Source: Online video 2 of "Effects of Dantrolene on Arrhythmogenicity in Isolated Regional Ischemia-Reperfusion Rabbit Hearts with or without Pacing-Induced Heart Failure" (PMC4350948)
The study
The authores induced heart failure in rabbits by about 4 weeks of rapid right ventricular pacing, tied off a coronary branch for 30 min and reperfused for 15 min in vivo, then optically mapped the isolated, Langendorff-perfused hearts before and during dantrolene (10 µM). Hearts without heart failure were also studied.

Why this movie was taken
It follows electrical activity in one failing heart during dantrolene, after rapid pacing had induced ventricular fibrillation. The view is a 25 × 25 mm area of left ventricular epicardium containing reperfused and non-reperfused zones, whose border is not marked here. The signal is presumably membrane voltage (RH237 dye), shown as fractional fluorescence change: red is depolarization, blue is repolarization. Cytochalasin D reduced motion. Acquisition was 269 frames/s (about 3.7 ms each); many file frames are duplicates, and no clock or scale bar is mentioned.

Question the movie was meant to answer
How do activation wavefronts travel across the mapped surface during this arrhythmia under dantrolene, and does their pattern change over time?

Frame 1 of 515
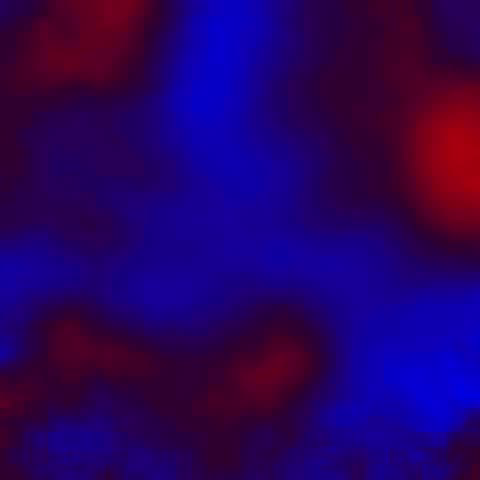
The system is the left ventricular epicardium of a failing rabbit heart, a sheet of myocytes coupled by gap junctions. Normally, sodium current depolarizes each cell, local current brings its neighbours to threshold, and one coherent wave crosses a field this size within tens of milliseconds. Potassium currents then repolarize the cells, and refractoriness keeps the wave from turning back. Heart failure and ischemia-reperfusion can disturb this order by slowing conduction, making recovery uneven and letting ryanodine receptors leak calcium from the sarcoplasmic reticulum. Dantrolene is known to stabilize those receptors; the movie asks how waves travel during pacing-induced fibrillation with the drug present.

The myocardium is already electrically fragmented. The presumed voltage signal shows one strongly depolarized region at the field's edge and several weaker, separate ones, divided by a continuous branching band of repolarized tissue. A single wave would more likely leave one continuous front and tail, so the pattern fits fibrillation, with neighbouring areas at different phases of their action potentials. The intermediate signal between them could be cells partway through upstroke or recovery, or averaging across depth and filtering. One frame cannot separate advancing fronts from recovering tails, or show whether any wave is re-entering.

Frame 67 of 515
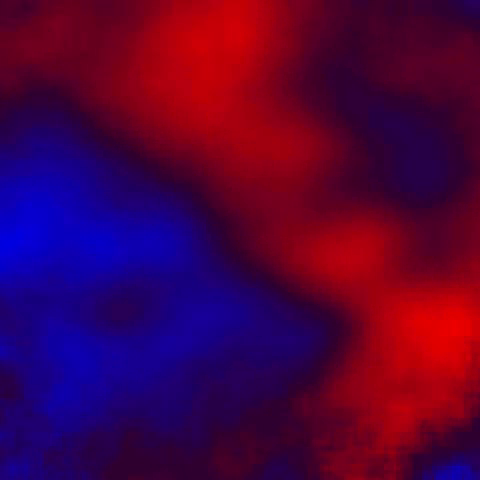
The failing epicardium is still fibrillating, but its small, weak islands have given way to broader waves that carry more tissue through depolarization together. A strong activation first appeared at one edge of the field, grew across the adjoining half, then shifted along that side as the cells behind it repolarized. Neighbouring tissue then depolarized strongly, having been weakly active and then repolarized earlier in this interval, so it had recovered enough to be excited again.

Meanwhile another wave developed at the opposite edge. Depolarized tissue now forms an almost continuous diagonal band across the field, probably because this wave and the reactivated region spread toward each other and joined. The side activated first is now largely repolarized and potentially excitable.

Re-entry could explain the repeat activation, but no complete circuit is visible yet; waves arriving from beyond the field or from deeper layers fit too. Nothing here isolates an effect of dantrolene. Each image is simply shown about twice, so if no acquisition was dropped, the reactivated tissue was excited about 90 ms apart, leaving little time for recovery between beats.

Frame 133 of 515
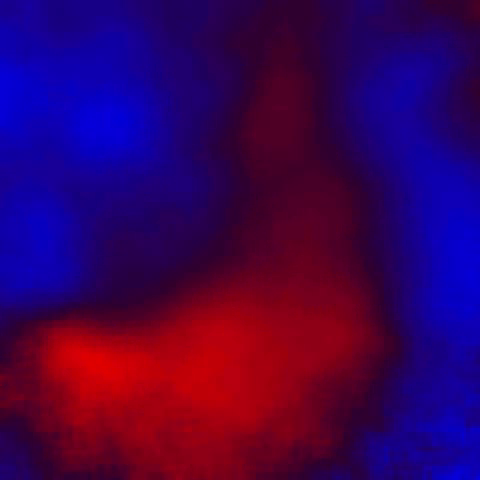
The fibrillating epicardium has gone through another round of activation, and excitation has passed from one half of the field to the other. The earlier diagonal band repolarized from its upper part while its tail moved along the far edge, and a narrow band of depolarization then ran from there through the recovered tissue back to the side activated first in the previous round. The band was weak at first, which could mean incompletely recovered sodium channels or averaging of out-of-phase cells across depth, but it strengthened where it met that side.

From this side, and from a second activation at the opposite edge, depolarization spread until most of one half was excited while the other was repolarized. A tongue then extended through the middle into the recovered half as tissue on its flanks repolarized. A separate activation arose at the field's edge and merged with it, forming the present broad depolarized region. The fainter trail behind it is probably recovering tail.

The order repeats the previous round: first side, adjoining half, middle, then the other half, with tissue in that adjoining half re-excited about 90–100 ms after its last activation. A re-entrant circuit that drifts and turns the same way each time is therefore plausible, although the separate activation at the edge means it does not drive everything alone.

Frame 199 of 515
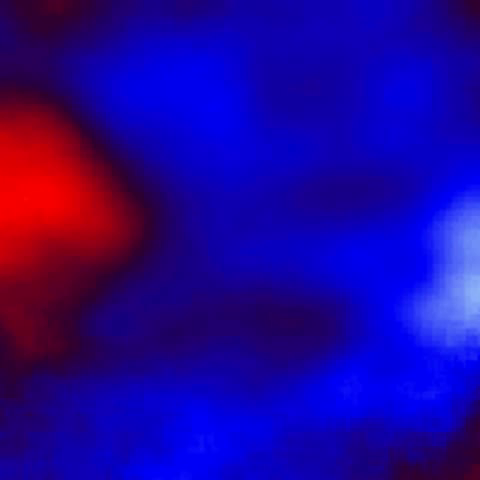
The fibrillating epicardium has completed a roughly circular sequence of activation, ending where it began. As the earlier depolarized region faded, excitation joined to it appeared along one side of the field and spread strongly through the recovered tissue ahead. A separate band activated along the opposite side, and the two joined. The side excited first then repolarized while depolarization shifted along the opposite side and back into the region active at the start.

As that region faded, a weak hook of depolarization curled from it toward the first side, which is now strongly re-excited, with a sharp border against repolarized tissue. Its strong signal suggests well-recovered sodium channels and synchronous cells. The widespread repolarization probably offers excitable tissue, although the unusually low signal at the far edge could be filtering or motion.

Excitation has thus turned once around tissue between the centre and the first side, in about 95 ms and in the same sense as the previous round. This is the clearest sign of re-entry within the field so far. The separate band on the opposite side, and the weakness of the hook, still leave room for waves from outside the field or from deeper layers.

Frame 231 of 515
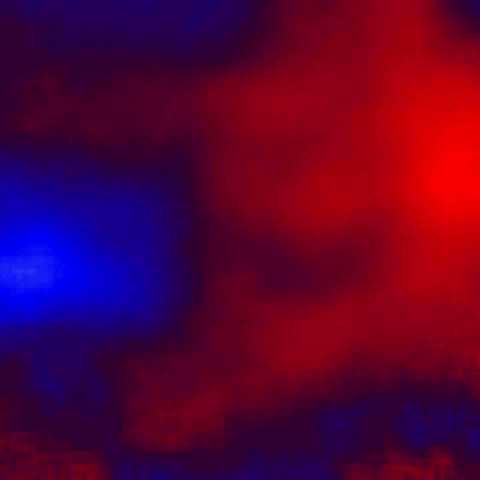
The fibrillating epicardium has just carried its most extensive activation so far. The strong wave at the field's edge joined activity along an adjacent edge and swept as one broad front to the opposite side, confirming that the repolarized tissue ahead was excitable.

The front did not capture everything evenly. A small patch beside its origin stayed weakly depolarized while excitation passed on one side and a second activation grew on the other. The two then merged beyond the patch, leaving almost the whole field depolarized. Incomplete recovery or local conduction block could explain the patch, as could out-of-phase activity at depth; whether it lies in reperfused tissue is unknown.

Repolarization then spread from this patch and the origin, roughly following the activation order, so the far edge, excited last, remains most depolarized. The intermediate signal between is probably recovering tail. Unlike the previous round, the wave closed beyond the patch from both sides instead of curling back around it. With almost all cells excited together, no free end of the wave was left to turn, so the circular activity seen before has stopped, at least within this field.

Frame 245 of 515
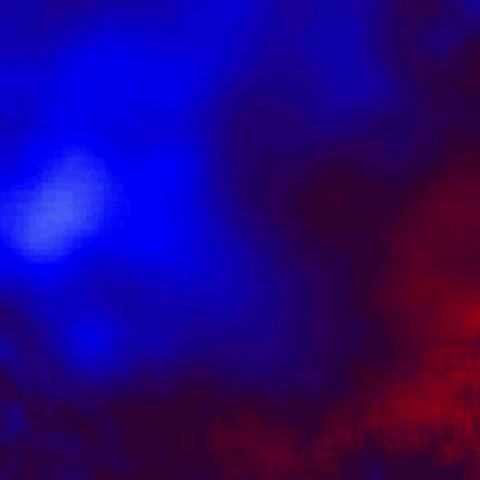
The failing epicardium is now mostly recovering from that extensive wave. Repolarization widened from the tissue around the wave's origin and joined a second recovering area along the adjacent edge, erasing the weakly active strip between them. The far edge, excited last, lost signal last, and a small central island also lagged, which suggests uneven action potential duration or late local activation. Outward potassium current is presumably restoring resting potential, so sodium channels over more than half the field are probably becoming available again.

Recovery is not the whole story. Depolarization shifted along the far edge toward one corner, where tissue that had been repolarized partway through this interval then became active. This suggests the wave turned into late-recovering myocardium, although a wave arriving from outside could look the same, and the corner's grainy signal makes its strength uncertain. Such surviving activity beside a large excitable area could start the next wave, but no re-entry into it is visible yet.

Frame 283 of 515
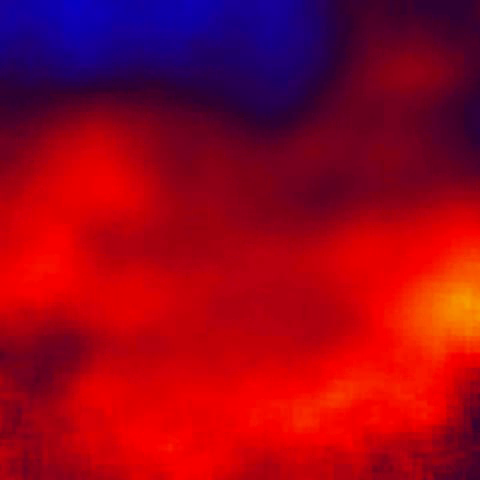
The fibrillating epicardium has been captured almost completely by a new wave, but not one visibly launched from the surviving corner activity. As that activity shrank to weak remnants, depolarization appeared at a different edge, the one beside the previous wave's origin, whose tissue had also activated early in that wave. It first showed partway along this edge, then widened and advanced as a broad front through recovered tissue. A source beyond the field, breakthrough from deeper layers or re-entry returning out of view could all explain this entry.

The front strengthened along one side, where cells had been most fully repolarized, consistent with well-recovered sodium channels and synchronous upstrokes. It then reached the centre and probably merged with weaker activity along the edge facing its entry, closing over the remaining repolarized tissue there. Two side patches lagged or activated only weakly, suggesting slow local conduction or incomplete recovery.

The entry edge is now repolarizing while the late-activated side facing it remains strongly depolarized. Recovery again roughly follows activation order, so this second broad sweep shows transient organization, though not a stable circuit or a proven dantrolene effect.

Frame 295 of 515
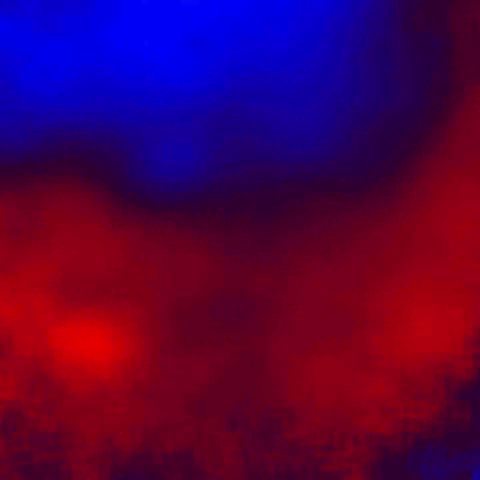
The failing epicardium is now repolarizing behind that second broad wave. Recovery has expanded from the entry edge across roughly the first third of the field, while the far side fades more gradually, again roughly following activation order. The recovery border is uneven: a small area ahead of it repolarized early and joined the main region as a finger before its neighbours caught up. Locally shorter action potentials, or earlier activation there, could explain this, with outward potassium current dominating sooner.

Both lagging side patches have now been drawn in. Beside one, a small focus became more depolarized while surrounding cells recovered, supporting delayed local activation through slow conduction or late recovery. The other, which had stayed repolarized while the wave passed it, was excited late from the strongly activated tissue next to it. Depolarization now forms a narrow strip along that side, reaching toward the entry edge. Such a late branch beside recovering tissue could turn and re-excite it, but it is fading and has not yet invaded the large recovered region.

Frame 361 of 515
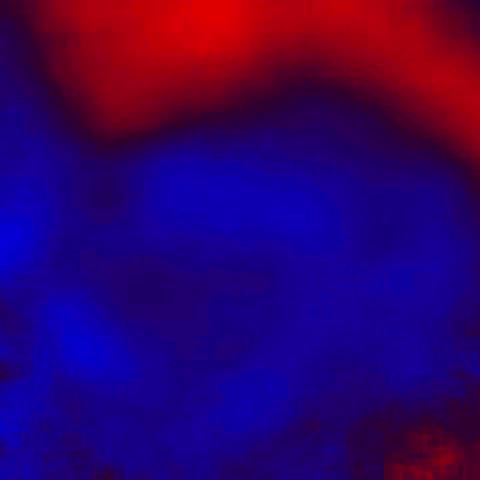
The failing epicardium has been swept from end to end by another wave and is now being invaded by the next, both through the same edge as the previous broad wave. The three entries came about 90–105 ms apart, which suggests more repeatable activation and favours a recurring source beyond the field, such as re-entry out of view or repeated breakthrough from depth, over wandering circuits within it. The late strip along the side faded, leaving only its tip weakly active at one corner of the entry edge. The first of these fronts appeared farther along that edge, across repolarized tissue, so the strip does not visibly explain it.

That front advanced fastest through the centre while both flanks lagged, and a separate patch activated ahead before all joined, consistent with uneven recovery or deeper conduction. The late focus shrank and vanished without spreading, then was re-excited and recovered before its neighbours. Its earlier lag was therefore probably a beat-to-beat delay rather than fixed long repolarization.

Most tissue ahead of the new, uneven front is repolarized and probably excitable. Without a pre-drug comparison, dantrolene's role remains unknown.

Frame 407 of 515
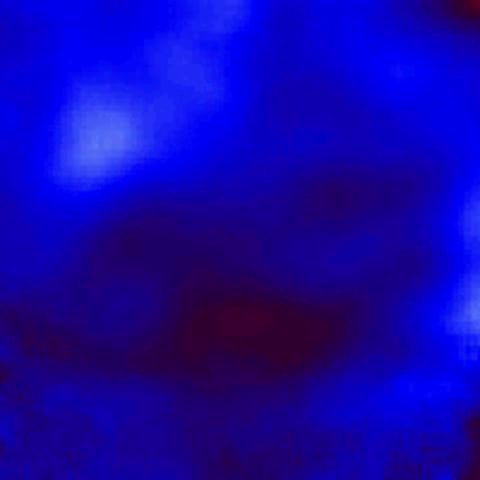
The failing epicardium has completed this third sweep from the same edge and is now almost entirely repolarized, the most uniform recovery so far. The wave did not cross as a straight front: it ran ahead along one flank, where depolarization was strongest, joined the weak activity in the far corner, and continued along the far edge. Excitation thus closed in on the central and opposite-side tissue from several directions and probably collided there, leaving only a small side patch lagging before it too activated.

Recovery retraced this order. The entry edge repolarized first, then the fast flank and far edge, so the last depolarized cells form a shrinking, faint island near the centre. Colliding waves extinguish each other against refractory tissue, which would explain why no wave re-emerged.

The deep recovery suggests cells repolarizing in near synchrony, though filtering could exaggerate it. Most sodium channels are probably available again. Faint depolarization at a corner of the entry edge could be the next wave arriving, so fibrillation cannot be called terminated.

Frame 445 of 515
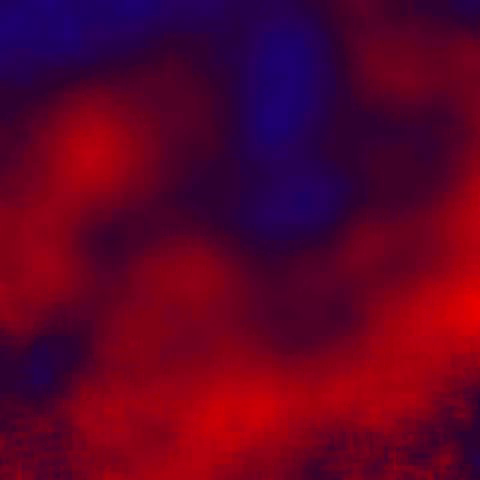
The failing epicardium has been captured by a fourth wave from the same edge, with the broadest and most coherent front so far. After a pause in which the central island faded, strong depolarization filled nearly half the field behind an almost continuous front. This fits synchronous upstrokes in well-recovered myocardium. The corner of the entry edge where I suggested the wave might be starting was instead among the weaker, lagging parts, so it was probably not the source.

The front then ran ahead along one flank and closed on a last pocket at the far edge. Recovery is now patchier than activation. A strip extending inward from the entry edge repolarized early, near where the front had led, while an early-activated island beside it remains depolarized, suggesting locally longer action potentials. A patch near the far edge recovered before its neighbours; it was weakly depolarized beforehand, so incomplete recovery may have shortened its action potential.

Repeated entry strengthens the case for a recurring source out of view, but this dispersion could still break the next wave.

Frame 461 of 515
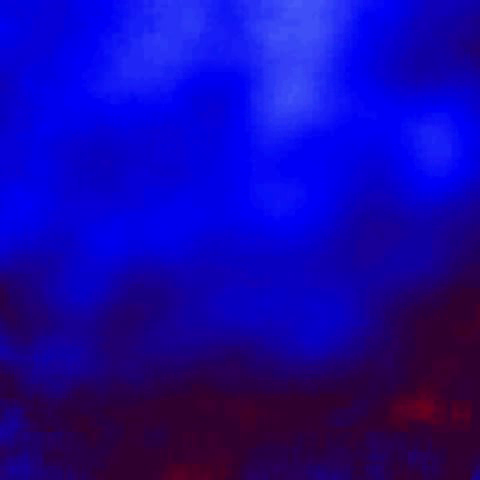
The failing epicardium has almost finished recovering from the fourth wave, and the patchy repolarization left behind it has evened out without re-exciting anything. Recovery spread from the entry edge and the early-recovered strip, which is now the most deeply repolarized tissue, across the centre toward the far edge. The lagging island near the entry edge shrank and faded in place, so its neighbours' recovery did not let it launch a wave; they were probably still refractory, or its current was too weak to excite them.

The far edge and adjoining flank held their depolarization longest, then lost it quickly, leaving weak remnants near one corner. Because the front reached the far edge late, activation order explains much of this lag, though longer action potentials may add to it. The third wave's recovery instead ended near the centre, so exit routes vary even while entry repeats.

No new front is visible, but most of the field is probably excitable again. A pause like this preceded the fourth wave, so it does not establish termination.

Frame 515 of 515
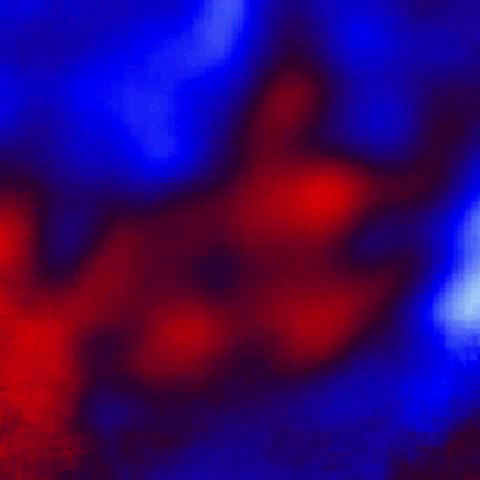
The failing epicardium has been captured by a fifth wave from the same edge, its most planar front so far. After the last remnants faded, depolarization entered at one corner of that edge and soon spanned the field as an almost straight line, crossing it in about 45 ms (roughly 0.5 m/s) and fitting synchronous upstrokes in uniformly recovered myocardium. Both flanks then led slightly, and the far tissue activated last.

Recovery is far less orderly. It advanced from the entry edge but also from the far corner and adjoining flank, although these activated late, implying shorter action potentials there. The two recoveries leave ragged central islands and one still-depolarized flank. A tongue lags roughly where the early-recovered strip lay after the fourth wave, so this dispersion varies between beats.

Activation thus changed from drifting, circular routes to entry from one side every 90–110 ms, probably from a recurring source out of view. This fits the authors' listed title for the recording, fibrillation converted to ventricular tachycardia, rather than termination: the rhythm is orderly but still very fast. The uneven recovery could still break another wave, and nothing here shows that dantrolene caused the change.

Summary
Ventricular myocytes pass excitation through sodium current and gap junctions, then regain excitability as potassium currents repolarize them. In this failing left ventricular epicardium, activation was initially fragmented (frame 1). Broader waves then turned repeatedly in the same sense through one part of the field, most clearly between frames 133 and 199, when one turn took about 95 ms. Near frame 220 a wave captured almost the whole field, and this circular activity stopped. Recovery left weak activity at one corner, which did not visibly launch another wave. From about frame 250, excitation entered through one edge and captured most of the field. Four more waves entered there: two by frame 361, another by frame 445 and a last by frame 515, about 90–110 ms apart. The last was nearly planar. The tissue became largely repolarized near frames 253, 410 and 465, but only for about 10–20 ms before the next wave. Recovery after the last wave was still patchy. Most images are shown twice; about 254 are distinct, so the movie spans about 0.94 s if no acquisition was dropped. The authors' video list gives this recording as fibrillation converted to ventricular tachycardia, which fits.

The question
The movie answers this well for this surface. Early wavefronts were fragmented, merged, and turned around a drifting core (frames 1–199), with up to several turning points present at once. These disappeared near frame 200 and did not return. From frame 250, five successive waves entered through the same edge and spread to the far side, with flanks or centre leading on different beats. The pattern therefore changed from re-entrant, shifting routes to repeated entry from one side, and local rates became much more uniform, while the main rate hardly fell (about 10.8 to 10.3 per second). A recurring source beyond the field or deeper in the wall is likely, but its circuit is not visible. The rhythm stayed fast: the field was never nearly quiet for longer than about 22 ms, whereas the non-failing heart recorded converting to sinus rhythm falls quiet for about 290 ms. In failing guinea pigs, dantrolene treatment reduced repolarization dispersion and ventricular arrhythmia (PMC10712946), but without an untreated comparison or marked zones, the conversion here cannot be attributed to the drug.

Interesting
1. Order returned without slowing: turning waves vanished near frame 200, yet activation continued at almost the same rate. The tachycardia may be driven by a circuit that moved out of view, with wavebreak lost rather than the driver. I am moderately confident that rotation was lost from this surface, and less so about the source. Panoramic mapping with electrodes across the wall would test it.

2. The fifth front was almost straight, yet recovery behind it was ragged (frame 515). Action potential duration may vary locally even when activation is orderly. I am moderately confident; activation and repolarization maps from unfiltered traces, compared with paced beats, would test this.

3. Patches on both flanks gave especially large signals, one strongly depolarized in frames 283 and 382 and deeply repolarized in frames 199, 314 and 515, the other deeply repolarized in frame 253. They could be better-preserved or more synchronous myocardium, or simply tissue with different dye loading, normalization or motion. Confidence in a biological cause is low. Ratiometric imaging, electrode recordings and histology of those sites would test it.

